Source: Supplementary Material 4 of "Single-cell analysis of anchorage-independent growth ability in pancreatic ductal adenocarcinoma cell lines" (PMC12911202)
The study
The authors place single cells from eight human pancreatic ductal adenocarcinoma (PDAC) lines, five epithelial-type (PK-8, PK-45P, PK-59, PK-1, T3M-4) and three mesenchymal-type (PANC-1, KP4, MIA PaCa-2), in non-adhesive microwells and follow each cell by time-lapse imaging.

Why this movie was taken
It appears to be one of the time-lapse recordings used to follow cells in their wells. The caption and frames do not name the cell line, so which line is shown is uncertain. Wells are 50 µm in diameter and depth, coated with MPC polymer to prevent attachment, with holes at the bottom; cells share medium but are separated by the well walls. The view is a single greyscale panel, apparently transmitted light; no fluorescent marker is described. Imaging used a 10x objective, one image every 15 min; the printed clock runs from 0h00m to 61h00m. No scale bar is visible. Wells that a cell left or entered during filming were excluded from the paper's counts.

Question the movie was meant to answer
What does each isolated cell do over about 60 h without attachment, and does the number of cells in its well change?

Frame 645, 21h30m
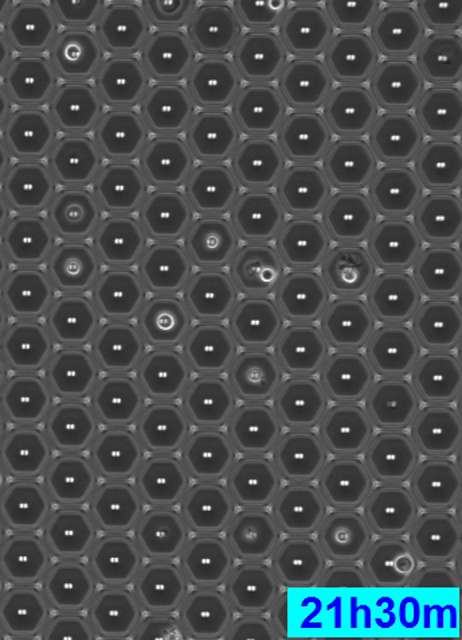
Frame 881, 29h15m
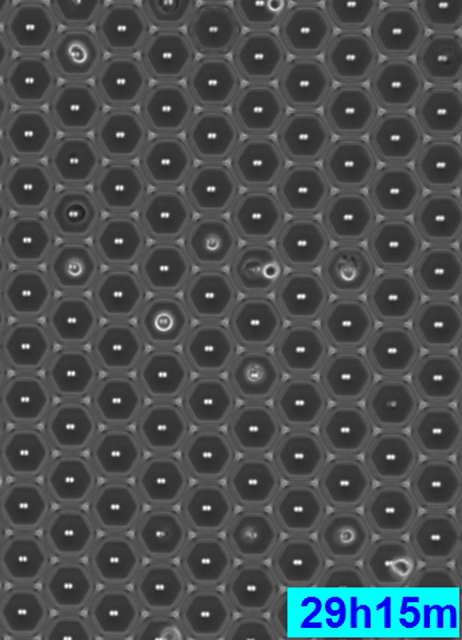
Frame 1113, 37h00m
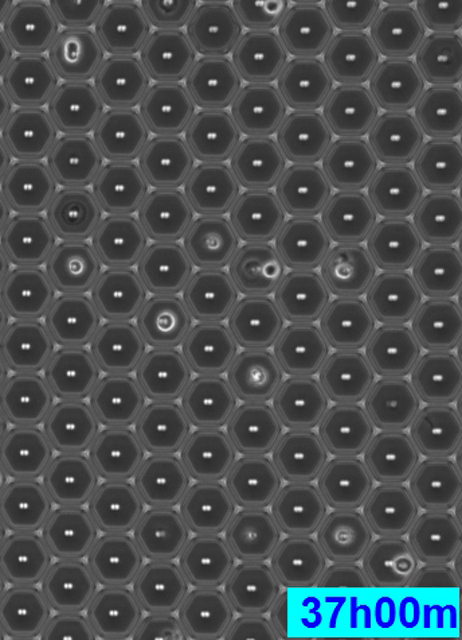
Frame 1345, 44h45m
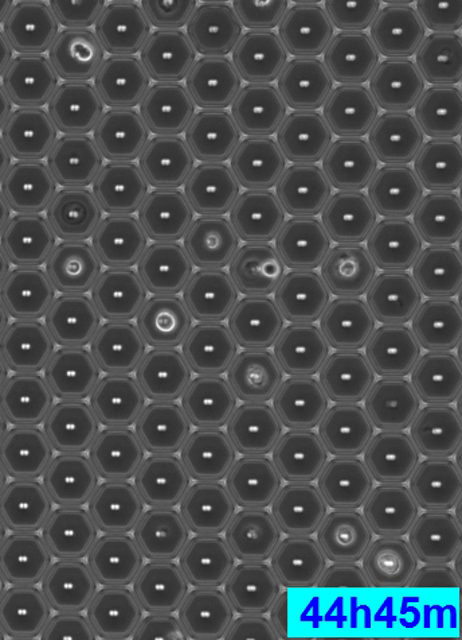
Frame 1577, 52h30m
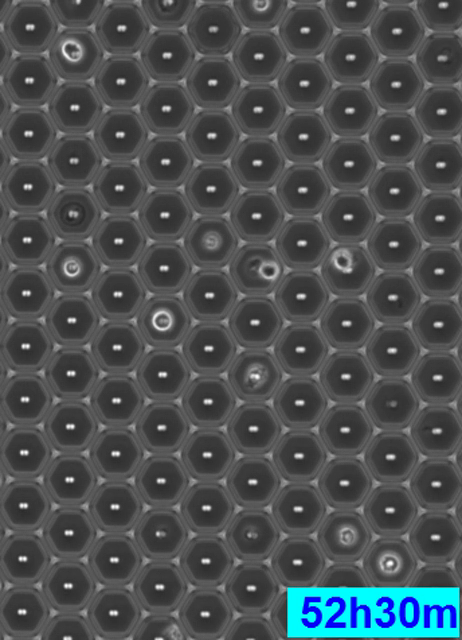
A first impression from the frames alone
Recurring loss and recovery of round shape at roughly cell-cycle spacing, with no separation into two cells. Seen: the cell turns mottled at about 19h00m, is broad and dim, then contracts at about 28h. It loses its rim again from about 39h30m, is broad and lobed at 44h45m, and is compact by 50h. It dims a third time from about 57h45m. The notes treat these as separate blebbing episodes. The onsets are about 20 h and 18 h apart, close to the roughly 24 h rhythm of the well that divides. Known: in some cells, loss of adhesion blocks completion of cytokinesis. Inference: the cell may enter mitosis on schedule, fail to separate, and become binucleate or polyploid. The well count would then score it as non-growing although its cell cycle is running. Three onsets in one cell are weak evidence of periodicity, and the third is only dimming.

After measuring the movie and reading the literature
A floating cancer cell loses roundness, irregularly
One unattached pancreatic cancer cell loses its smooth round outline for many hours, partly regains it, loses it again and is not seen to split in two, but no cell-cycle rhythm could be shown and the cause is untested.

What decides the question, nuclear number, DNA content or a mitotic reporter, is absent from these images. What follows is about shape in one cell.

Layout in Fig. 1 identifies the movie as PK-59, where 97.9% of wells stay at one cell, so not dividing is usual here. The cell is a bright ring beside the wall until 18.8 h and mottled at 19.1 h. Interior brightness steps from 6.7 to 25.3, although the rim had been falling since about 13 h. Recovery near 29 h is partial. The rim falls again from 37 to 44 h, a compact bright ring returns by about 50 h, and the last change, from 57.5 h, is dimming alone.

The rhythm is not supported. Named onsets are about 20 and 18 h apart, but crossings of one rim level are 15 and 21 h apart, and of another 10 and 28 h. Autocorrelation is negative between 10 and 24 h, surrogate p 0.73. One short trace, with a test not checked on a periodic signal, cannot exclude a rhythm.

Failed mitosis is not supported either, but shape cannot exclude it. The one reference division goes from smooth at 23.7 h to two-lobed at 24.0 h; the target shows no equal furrow and loses roundness for hours. Against my own reading, the PK-1 cell marked as divided in Fig. 1 alternates between two-lobed and round views, so a round outline can hide two bodies, and a short furrow could fall between images.

Optics are a second caution. A control cell keeps its rim throughout, but its interior brightens at about 38-45 h, focus has one high value at 35.4 h, and a neighbour is mottled at 44-49 h. Episode 1 is therefore better established as cell-specific than episode 2.

By eye, 3 of 15 cells inspected in PK-45P, T3M-4 and PK-1 show long irregular spells, and 2 of those 3 become round again. KP4 and PANC-1 were not scored. I make no claim about PDAC cells in general.

I favour irregular blebbing or vacuolation without mitosis in a detached cell, about 65%; neither blebs nor viability is demonstrated. Slow anoikis is the main alternative. The paper reports cell numbers only. The nearest opened papers describe cytokinesis-blocked lobed cells in suspension and blebs linked to survival after detachment. What is new is only this single-cell description.

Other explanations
1. Failed cytokinesis (first reader). At least one event about 10%; three on a cell-cycle rhythm about 3%. For: enlargement, and transient body-plus-lobe views at 27.4-28.5 and 47-49 h; the PK-1 cell (225,130) shows that lobed and round views can alternate, through rotation or regression. Against: no equal furrow in any image of the target; episodes last many hours; onset is loss of roundness, whereas mitosis normally rounds a cell (established knowledge); no rhythm detected. A furrow lasting under 15 min could be missed.

2. Slow anoikis or other degeneration. About 15%. For: overall dimming, dim at the end; the paper thinks non-growers probably include anoikis. Against: outline kept to 61 h and rim recovers to 130 at 49.5 h, unlike PK-1 (172,370), which collapses after about 32 h, or L216 here, whose signal is gone by about 34 h. No death stain.

3. Optical or height effect. About 10% as the whole explanation, and a likely contributor after 35 h. For: control interior brightening at 38-45 h, focus value at 35.4 h, move over the holes at 41.9 h, neighbour mottled at 44-49 h. Against: mottling at 19 h starts beside the wall without a matching change in the control's rim, and granules are seen at 40 h before the move.

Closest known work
Nearest to the first reader's claim: PMC3741384 (opened, passages). Cells with a defective G1 checkpoint keep cycling in suspension with incomplete cytokinesis and become bi- or multilobular; some become binucleate on re-attachment. Same: suspension, no separation. Differs: dumbbell or elongated doublets, EdU and midbody markers. It also notes that in other cell lines the two bodies quickly press together into an elongated form.

Nearest to my reading: PMC10753850 (opened, passages), a commentary on Weems et al. (original not opened): blocking blebs kept melanoma cells from developing anoikis resistance. Same: detached cancer cells, blebbing. Differs: melanoma; no multi-hour episodes in the passages read; our blebs are unproven.

PMC6702736 (opened, passages): detached fibroblasts hold the intercellular bridge over 40 h, few regress; active Ras permits division. Differs: markers, fibroblasts.

PMC11542918 (opened, passages): large vacuoles in detached epithelial cells with disrupted actin. Differs: a single giant vacuole, mainly drug-induced.

PMC10690954 (search result only): PDAC sphere time-lapse; populations, not single cells.

Left as new: only a description of multi-hour loss and return of roundness in one PK-59 cell.

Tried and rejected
Threshold segmentation and first ring fit failed for the target (displaced well centre, search too short); those target values were discarded and a check corrected both. A check gave no output. Field-wide focus or illumination as the whole cause of episode 1 was rejected using the control's rim; for episode 2 it is not fully rejected, because the control's interior also brightened. The fit shows the known division only as a brief rim drop (127 at 24.75 h), so division was judged by eye. The low-left cell's mottling barely registers as a rim dip (83 at 45.75 h), so the rim measure is not a sensitive detector of mottling. The periodicity test was not checked on a known periodic trace and uses one 61 h trace: it fails to support a rhythm and does not exclude one. Other movies were judged by eye only.

